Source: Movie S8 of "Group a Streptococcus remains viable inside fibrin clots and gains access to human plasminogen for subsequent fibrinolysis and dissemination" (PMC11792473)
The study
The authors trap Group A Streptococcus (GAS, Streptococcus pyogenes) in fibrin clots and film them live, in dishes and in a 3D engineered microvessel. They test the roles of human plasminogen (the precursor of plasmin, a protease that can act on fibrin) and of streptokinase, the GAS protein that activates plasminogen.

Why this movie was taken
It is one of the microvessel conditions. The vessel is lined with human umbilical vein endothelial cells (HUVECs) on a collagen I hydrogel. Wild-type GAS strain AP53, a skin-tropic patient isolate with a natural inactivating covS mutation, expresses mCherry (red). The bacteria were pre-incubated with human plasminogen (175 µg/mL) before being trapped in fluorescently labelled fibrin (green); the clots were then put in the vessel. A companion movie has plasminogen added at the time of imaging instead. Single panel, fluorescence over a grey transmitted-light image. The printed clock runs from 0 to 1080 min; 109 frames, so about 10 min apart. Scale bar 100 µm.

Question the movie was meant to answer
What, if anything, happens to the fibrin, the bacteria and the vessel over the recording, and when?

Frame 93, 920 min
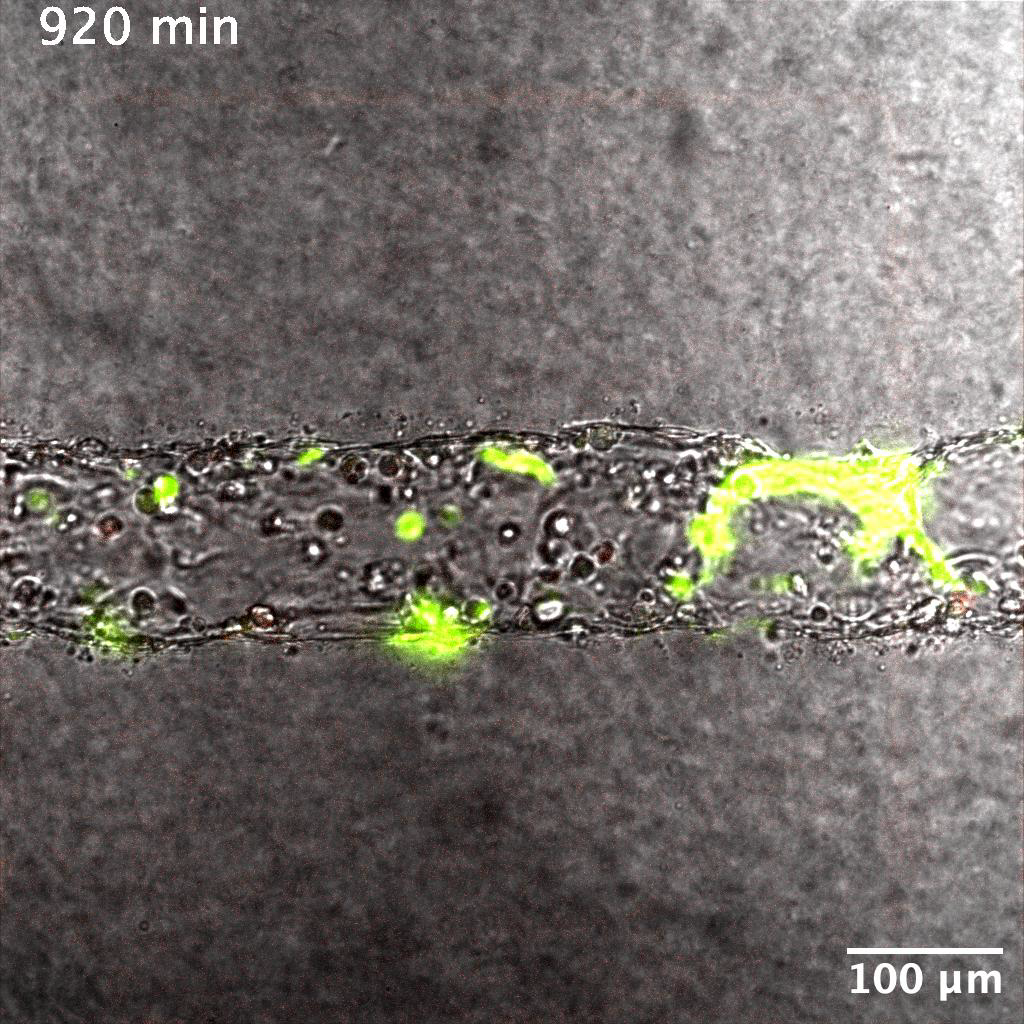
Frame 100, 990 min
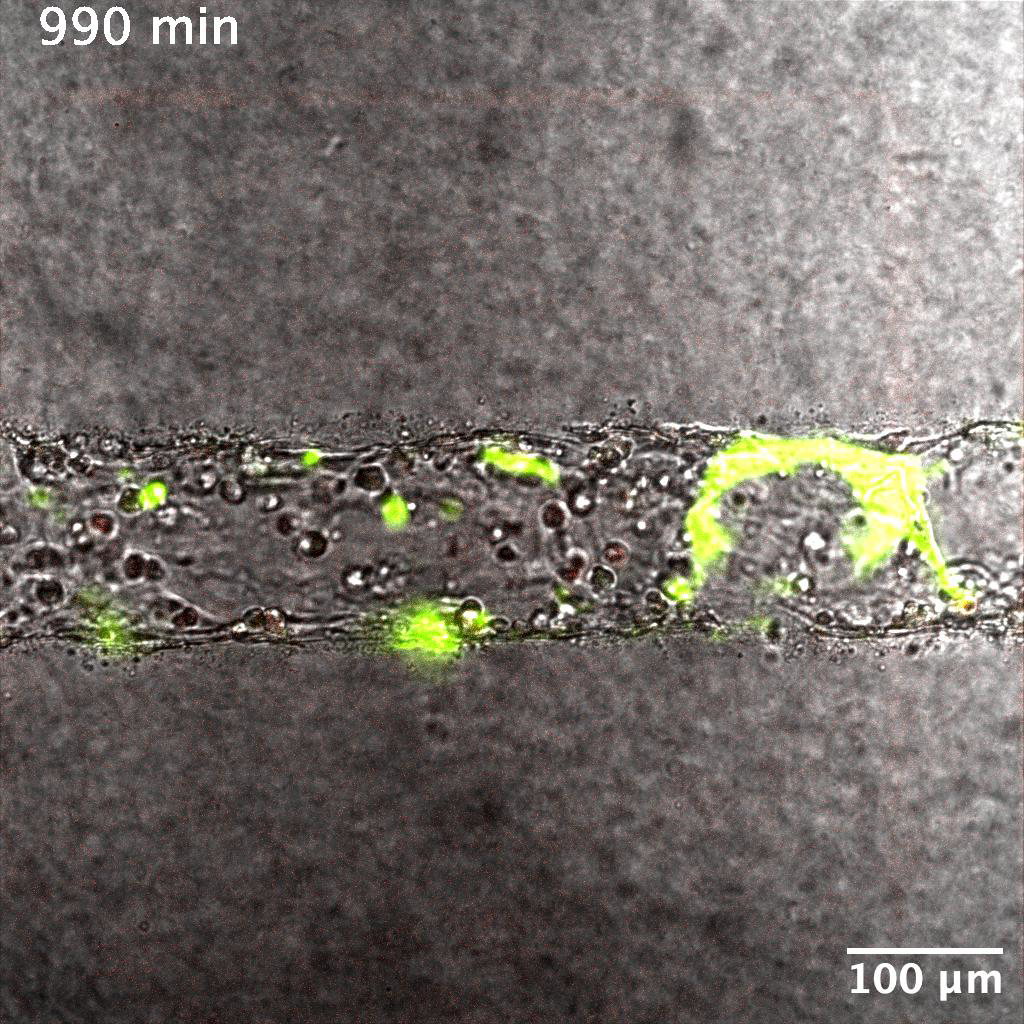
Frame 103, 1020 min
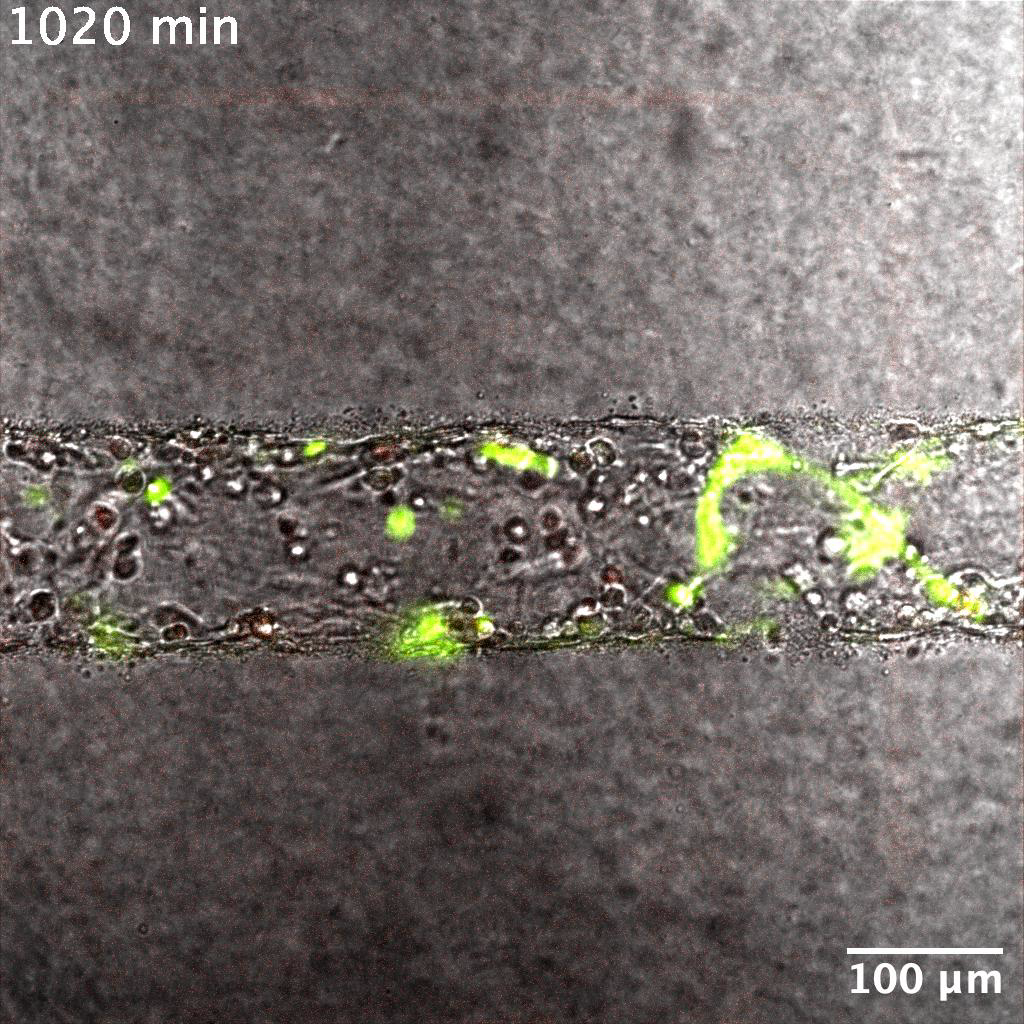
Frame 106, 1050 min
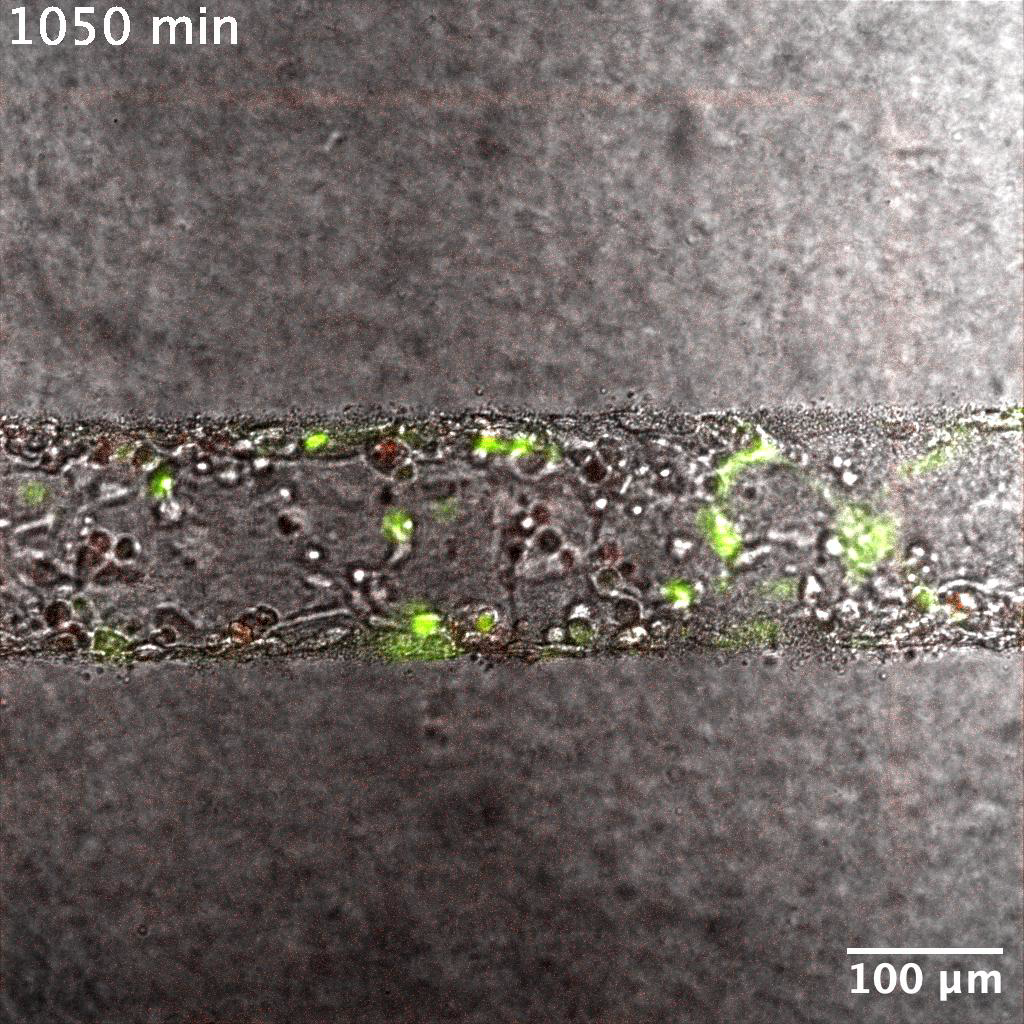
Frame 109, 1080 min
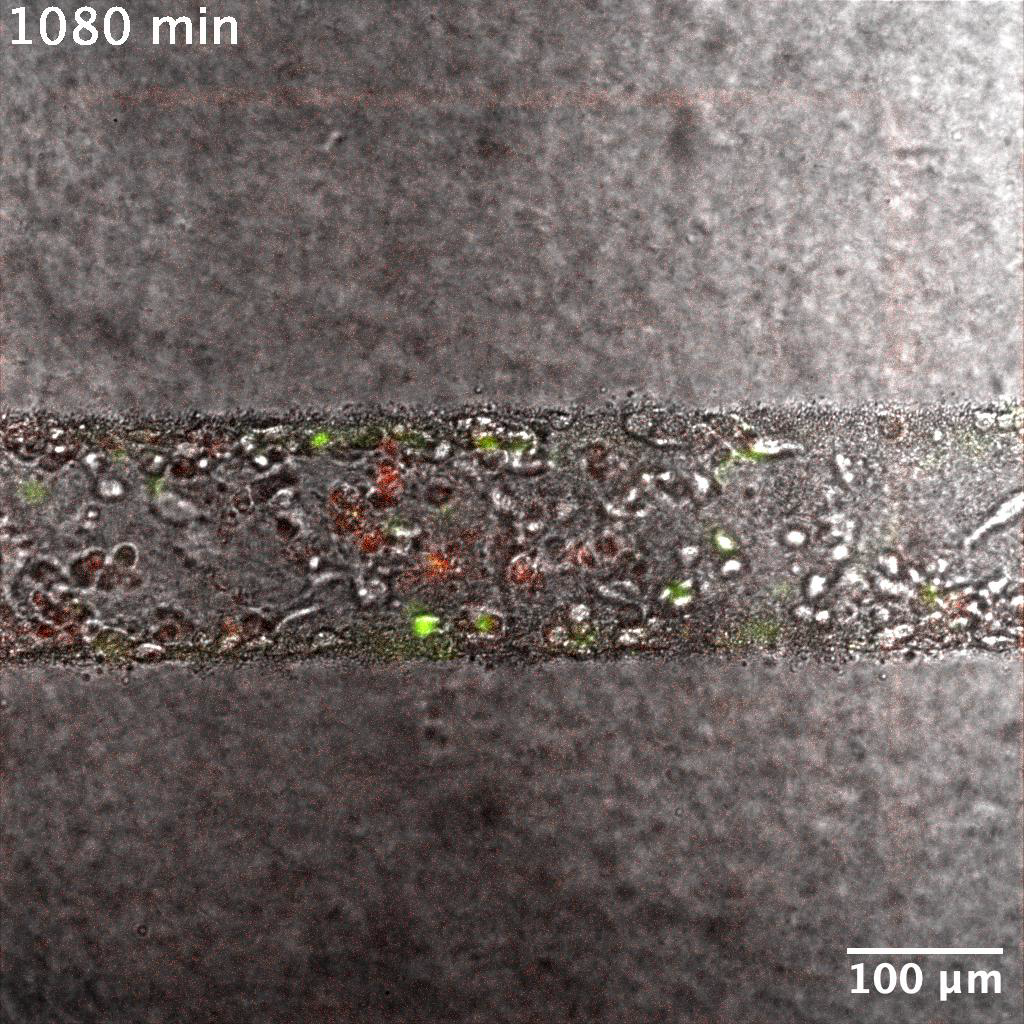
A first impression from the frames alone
A fine-grained layer appears on the outer side of the endothelium before the adjacent fibrin fails, so the lytic bloom may start under the lining and not inside the clot. Seen: from about 970-990 min fine grains appear outside the endothelial line above the large clot's outer corner, while the fibrin is still bright. The cord from that corner fails at 1000-1010 min, and grains fill the vacated arch by 1020-1050 min. Known: streptokinase turns plasminogen into plasmin, and more bacteria would secrete more of it. Inference: bacteria multiplying in a pocket between endothelium and collagen could dissolve the clot from its wall side. The background expects bacteria trapped within fibrin to free themselves from inside. Grains could instead be cell debris, or bacteria released from the clot by early lysis too small to see.

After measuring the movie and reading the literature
Grains outside vessel lining precede one clot's collapse
In one clot of one artificial-vessel movie, fine bacteria-sized grains gather just outside the lifted vessel lining about 10-50 minutes before that clot measurably dissolves, but a second clot shows no clear lead, the first hole opens on the clot's inner side, and whether the grains cause the dissolving is untested.

What could not be tested comes first: depth of the grains, their identity, and whether they cause lysis. What follows is timing in a flat projection, at 10 min steps.

The observation holds at the place named. Over hours the largest clot contracts into an arch and draws the vessel lining inward, opening a gap to the collagen. At about 950-980 min fine, bacteria-sized grains appear in this gap while the fibrin beneath is still bright. Texture rises at frames 96-99 in most strips and thresholds; in 60 plain-gel strips none gives a false call before frame 101, though 14 do afterwards. The whole clot shows measurable loss at 100-102 and the band touching the wall at 103-104. Grains then fill the emptied arch.

The count is small. Of five clots in this movie only two can be timed, because later calls fall where plain gel also misfires. One has the lead; the other, at the lower wall, has grains and fibrin loss within 0-1 frame. Of two companion microvessel movies, neither shows it: S7 has no visible outer layer and its wall strips are unusable. In S6 a lumen texture call at frame 24 precedes fibrin loss at 28-29, without drift correction.

Several results go against a start under the lining. The first hole opens on the lumen-facing side of the clot, 30-60 µm from the wall, at frame 101; the wall band goes later. Fibrin is 50-80% saturated near the wall, so early thinning is hidden, and a dip in green-minus-blue on that face at frames 98-99 is unresolved. The drawn-in lining starts moving back at frame 91, before the grains, although a smaller reversal happened earlier. The gap has no red above plain gel, and one registered strip gets no formal onset.

The most likely account is that streptococci multiply in a gap made by clot contraction, as one of several sites active within half an hour. That they are bacteria, and under the lining, is inference. Bacteria shed by hidden early lysis, and cell debris, remain open.

The paper reports lysis at about 18 h and its Fig. 9 skips this window. It says bacteria grow only after lysis and that central and peripheral bacteria cannot be told apart. The nearest paper opened, from the same group, shows clot loss before cell-sheet retraction. Five searches found no report of grains outside the lining before clot loss.

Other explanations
1. Bacteria shed by early lysis hidden by saturation, collecting in the gap; about 25%. For: saturated fibrin, green-minus-blue dip at f98-99 on the right face, wall springing back from f91. Against: green itself holds until f100.
2. First reader: growth under the lining starts the lysis; about 7%. For: the lead at one clot. Against: lumen-side first hole, no clear lead at the second clot, no layer in S7.
3. Cell debris, blebs or collagen fragments; about 10%. For: no red, and coarser granules along the bottom outer wall long before. Against: fast increase and likeness to the later lumen bloom.
4. Artefact; about 3%. For: textures after f101 give false calls in gel. Against: none before f101 in 60 gel strips; gel displacement under 0.5 px over frames 91-101; grains visible by eye at f98-99.

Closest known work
Nearest opened: PMC8230121 (by keyword), same group and strain: fibrin clot beside a keratinocyte sheet; clot dissolves first, sheet retracts later, bacterial growth at sheet edges is said to matter. Same: bacteria at a cell-layer margin with plasmin and fibrin. Differs: no vessel, no gap under a lining. Left as new: grains outside the lining before measurable loss of one clot.
PMC11792473 (source, opened): same movie, lysis only.
PMC12244714 (abstract only): group B streptococcus microcolonies perforate zebrafish brain vessels; no clot.
PMC6918119 (abstract only): platelets adhere to collagen exposed through gaps in engineered vessels; no bacteria.
PMC5038080 (abstract only): streptococci escape clots by activating plasminogen; no site of first growth in the abstract.

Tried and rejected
Frame-difference onset maps after f101: gels shift up to 6 px. Whole-field registration: top and bottom gels move oppositely. Red channel: pocket equals gel, uninformative. A 40%-of-baseline fibrin-loss map flagged the inner arch at f98, which is the arch moving, not lysis. Clot-by-clot lead over five clots: three fall in the range where gel strips also give false calls, so only two count. S7 outer-wall strips that seemed to rise at f88-93: the same bump is in far gel, so discarded. My earlier statement that S6 grains come later is withdrawn: lumen texture is called at f24, before fibrin at f28-29. Right-lumen texture near the large clot: no z>2 rise to f106.

